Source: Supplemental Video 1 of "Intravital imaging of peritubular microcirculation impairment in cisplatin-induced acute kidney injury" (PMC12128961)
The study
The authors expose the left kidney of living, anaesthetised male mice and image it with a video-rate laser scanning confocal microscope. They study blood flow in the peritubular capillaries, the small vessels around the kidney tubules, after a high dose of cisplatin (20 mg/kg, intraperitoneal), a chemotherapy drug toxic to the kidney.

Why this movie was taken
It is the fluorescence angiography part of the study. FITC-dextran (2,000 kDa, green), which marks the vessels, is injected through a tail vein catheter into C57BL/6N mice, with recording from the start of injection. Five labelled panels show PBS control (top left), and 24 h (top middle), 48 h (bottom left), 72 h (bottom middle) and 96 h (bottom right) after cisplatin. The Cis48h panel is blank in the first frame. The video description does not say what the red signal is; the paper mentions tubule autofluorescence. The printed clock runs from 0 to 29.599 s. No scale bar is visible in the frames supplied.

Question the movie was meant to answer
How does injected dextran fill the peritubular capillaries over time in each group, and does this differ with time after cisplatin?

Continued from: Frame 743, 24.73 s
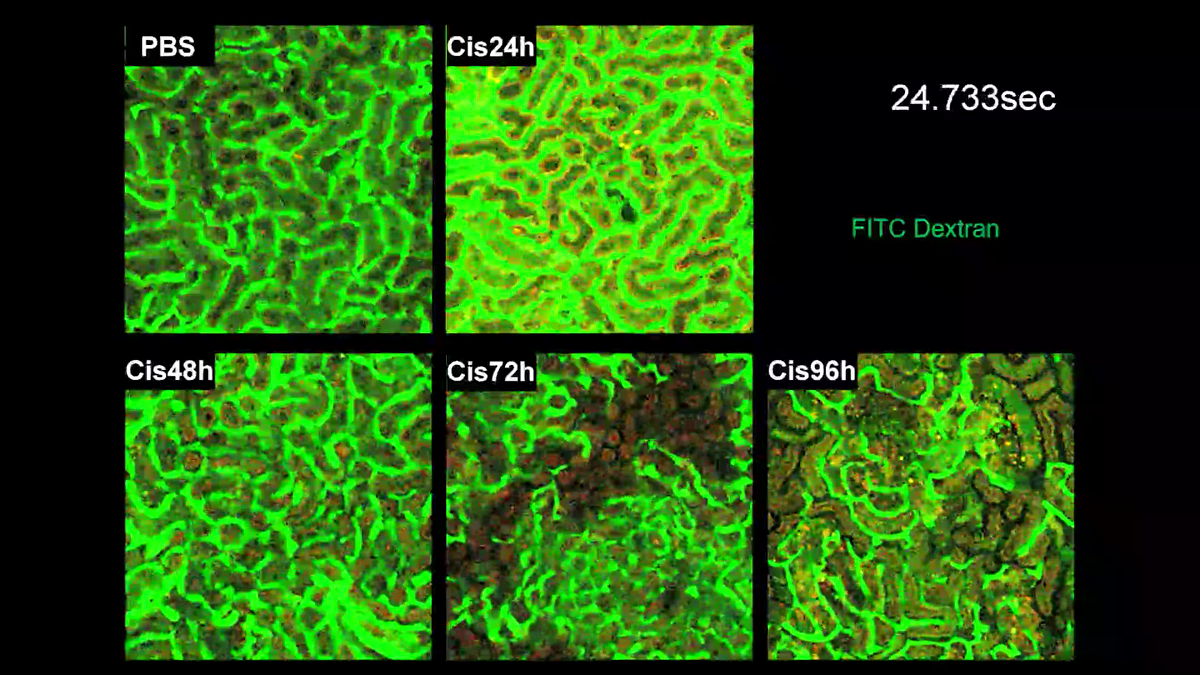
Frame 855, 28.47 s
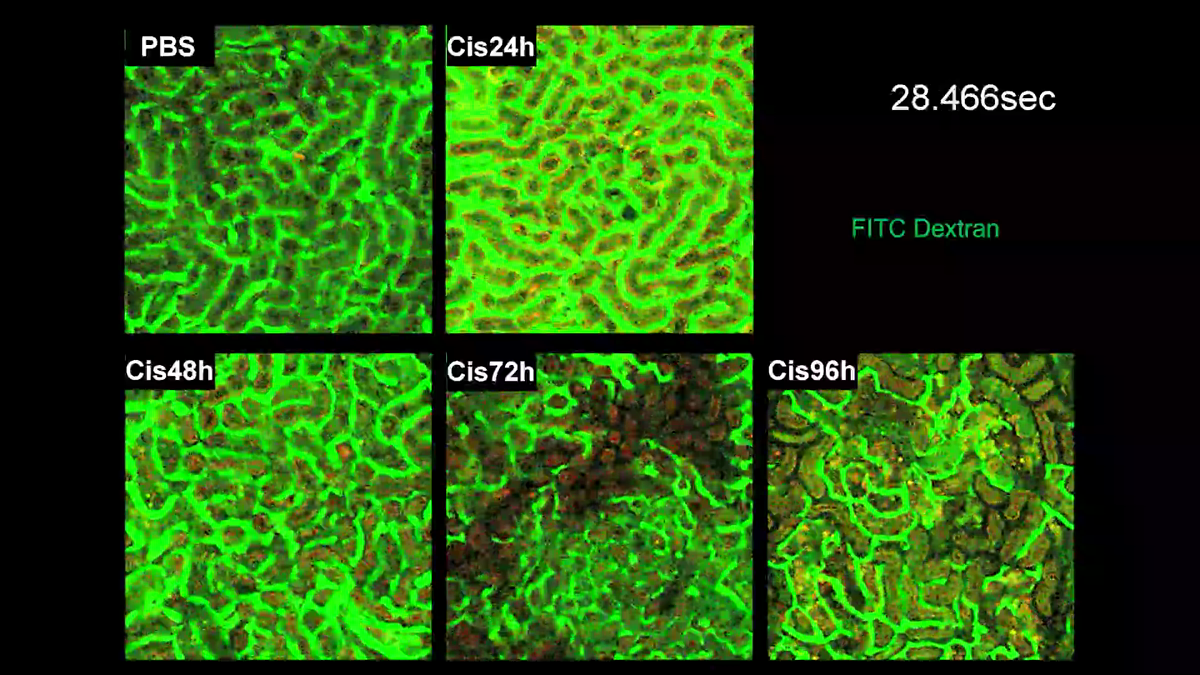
The capillary networks hold the territories they had reached by 24.7 s, and no group clearly recruits or loses one. At 72 h, dextran still fails to fill the core of the band about 19 s after first arrival, and the served mesh beside it goes on fading; at 96 h, many tubules still lie between dark gaps beside well-filled capillaries. The 48 and 96 h networks brighten very slightly, possibly from returning dye. The 48 h network remains almost continuous, so its main defect was slow, uneven filling, while the 72 and 96 h fields also retain unserved territories.

Well-filled neighbours show that dextran reached these kidneys, so late injection or weak systemic delivery alone cannot explain the persistent gaps. Constricted feeding arterioles, compression by swollen tubules, or plugging by blood cells or clots remain possible causes. So does narrowing of the capillaries themselves: after ischaemia in rats, pericytes constrict peritubular capillaries while arterioles stay open (PMC8947765). Focal depth may still exaggerate the 72 h gap. Cells there are probably short of oxygen, which would add to cisplatin's direct toxicity, but the movie shows neither oxygen level nor which came first. With one field per group, the time course is suggestive only.

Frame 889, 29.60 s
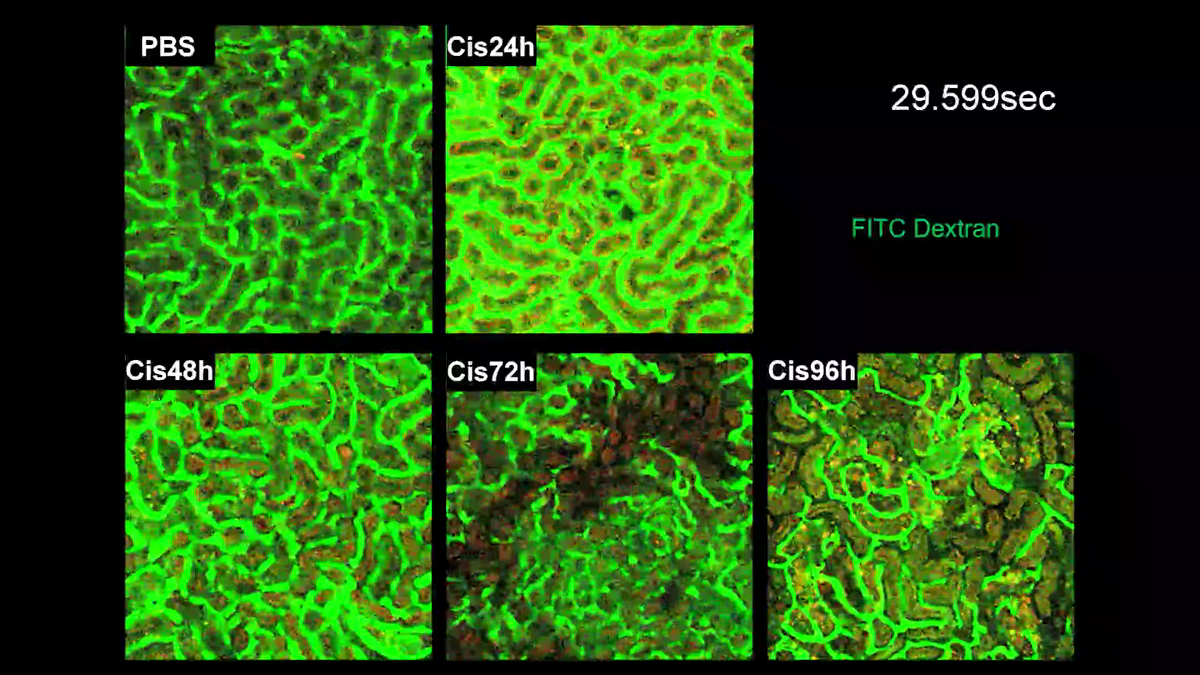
The capillaries recruit no new territory in the last second, and the filling pattern of each kidney holds to the end. Small shifts in vessel outline do not exceed compression flicker. Measured from first arrival, dextran forms a nearly continuous network in about 1.6 s in PBS, 2.5 s at 24 h and 10 s at 48 h. At 72 and 96 h filling is still incomplete after about 20 s. In these fields, delivery therefore goes from near normal to delayed, then to regionally absent, although the recording is too short to call the unserved territories permanently blocked.

At 96 h the gaps beside dye-filled capillaries remain dark, so dextran is not spreading visibly into the surrounding interstitium. This argues against gross rupture of the capillary wall there, but a 2,000 kDa tracer would miss leakage of smaller molecules. The remaining fault is more probably in getting plasma into these capillaries than in retaining it.

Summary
The peritubular capillaries receive blood from efferent arterioles and supply the tubules they surround. FITC-dextran, too large for normal glomerular filtration, shows when plasma reaches them. No network had filled at 3.8 s. Dextran reached PBS capillaries at about 5.1 s and formed a nearly continuous mesh by 6.7 s. The 24 h network began at about 5.8 s, passed through a similar patchy stage and joined by 8.1 to 8.4 s. The 48 h kidney began at about 7.6 s from isolated islands and became nearly continuous only at about 17 s. The 72 and 96 h kidneys began at about 9.3 to 9.4 s, filled separate territories, and still had large unserved areas at 29.6 s. PBS and 24 h signals peaked, eased and rose again, with second maxima at about 14 and 20 s, consistent with first pass and recirculation. The 48 h signal eased after 17 s without losing territory, so its late capillaries probably carry flow; the 72 h mesh faded until the end. A steady signal shows which vessels hold plasma, not how fast it moves. Constricted arterioles or capillaries, compression by tubules, or intravascular plugs could explain the slow and missing filling.

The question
The movie answers this partly. Capillary filling clearly differs between these fields: from first arrival to a near-continuous mesh took about 1.6 s in PBS, 2.5 s at 24 h and 10 s at 48 h, and was not reached within about 20 s at 72 and 96 h. The 6.73 s frame shows PBS filled and 24 h filling; 13.53 s shows the incomplete networks at 48 to 96 h; 21.00 and 29.60 s show 48 h nearly filled, with gaps persisting at 72 and 96 h. Arrival delay alone is weak evidence because injection and cardiac output may differ. One field per group, a shift of the optical section at 72 h between about 13.5 and 15 s, and the short recording prevent firm conclusions about a general time course, cause or permanence. In a companion recording of other fields, dextran outlined a nearly complete network at 72 h, yet few labelled red cells moved through the 72 and 96 h fields. Gaps like those here may therefore be patchy, and dextran filling may overstate blood-cell flow.

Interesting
1. Debris and poor filling do not coincide neatly. At 96 h, granule-rich tubules lie beside filled capillaries, while smoother tubules nearby remain unserved; across that field granule density does not predict filling. Local tubule debris may therefore not determine capillary failure. Tubule segment could matter: the authors describe preserved perfusion around OAT1-labelled tubules, presumed S2, in a companion recording. Confidence is moderate for the pattern, low for the cause. Test by scoring segment, injury markers and filling in the same territories, repeatedly over days.

2. Unserved territories have sharp borders despite filled neighbours at 72 and 96 h, and vessels along those borders fill only slowly between about 17 and 24 s. Failure may occur in individual feeding arterioles or through local constriction or plugging. Confidence is moderate at 96 h, lower at 72 h because of the depth shift. Test with depth stacks, arteriole diameter, labelled platelets, leukocytes and red cells, and a vasodilator.

3. The 24 h network, which I called complete, surrounds a small dark spot. It was already dark before dye, set in a brighter patch, and stays dark to the end. It could be a local perfusion defect, but is more probably a non-capillary profile: distal tubules and collecting ducts lack autofluorescence and look empty in kidney imaging (PMC8988037). Confidence is low. Test with depth stacks, endothelial and segment labelling, and more 24 h and PBS fields.

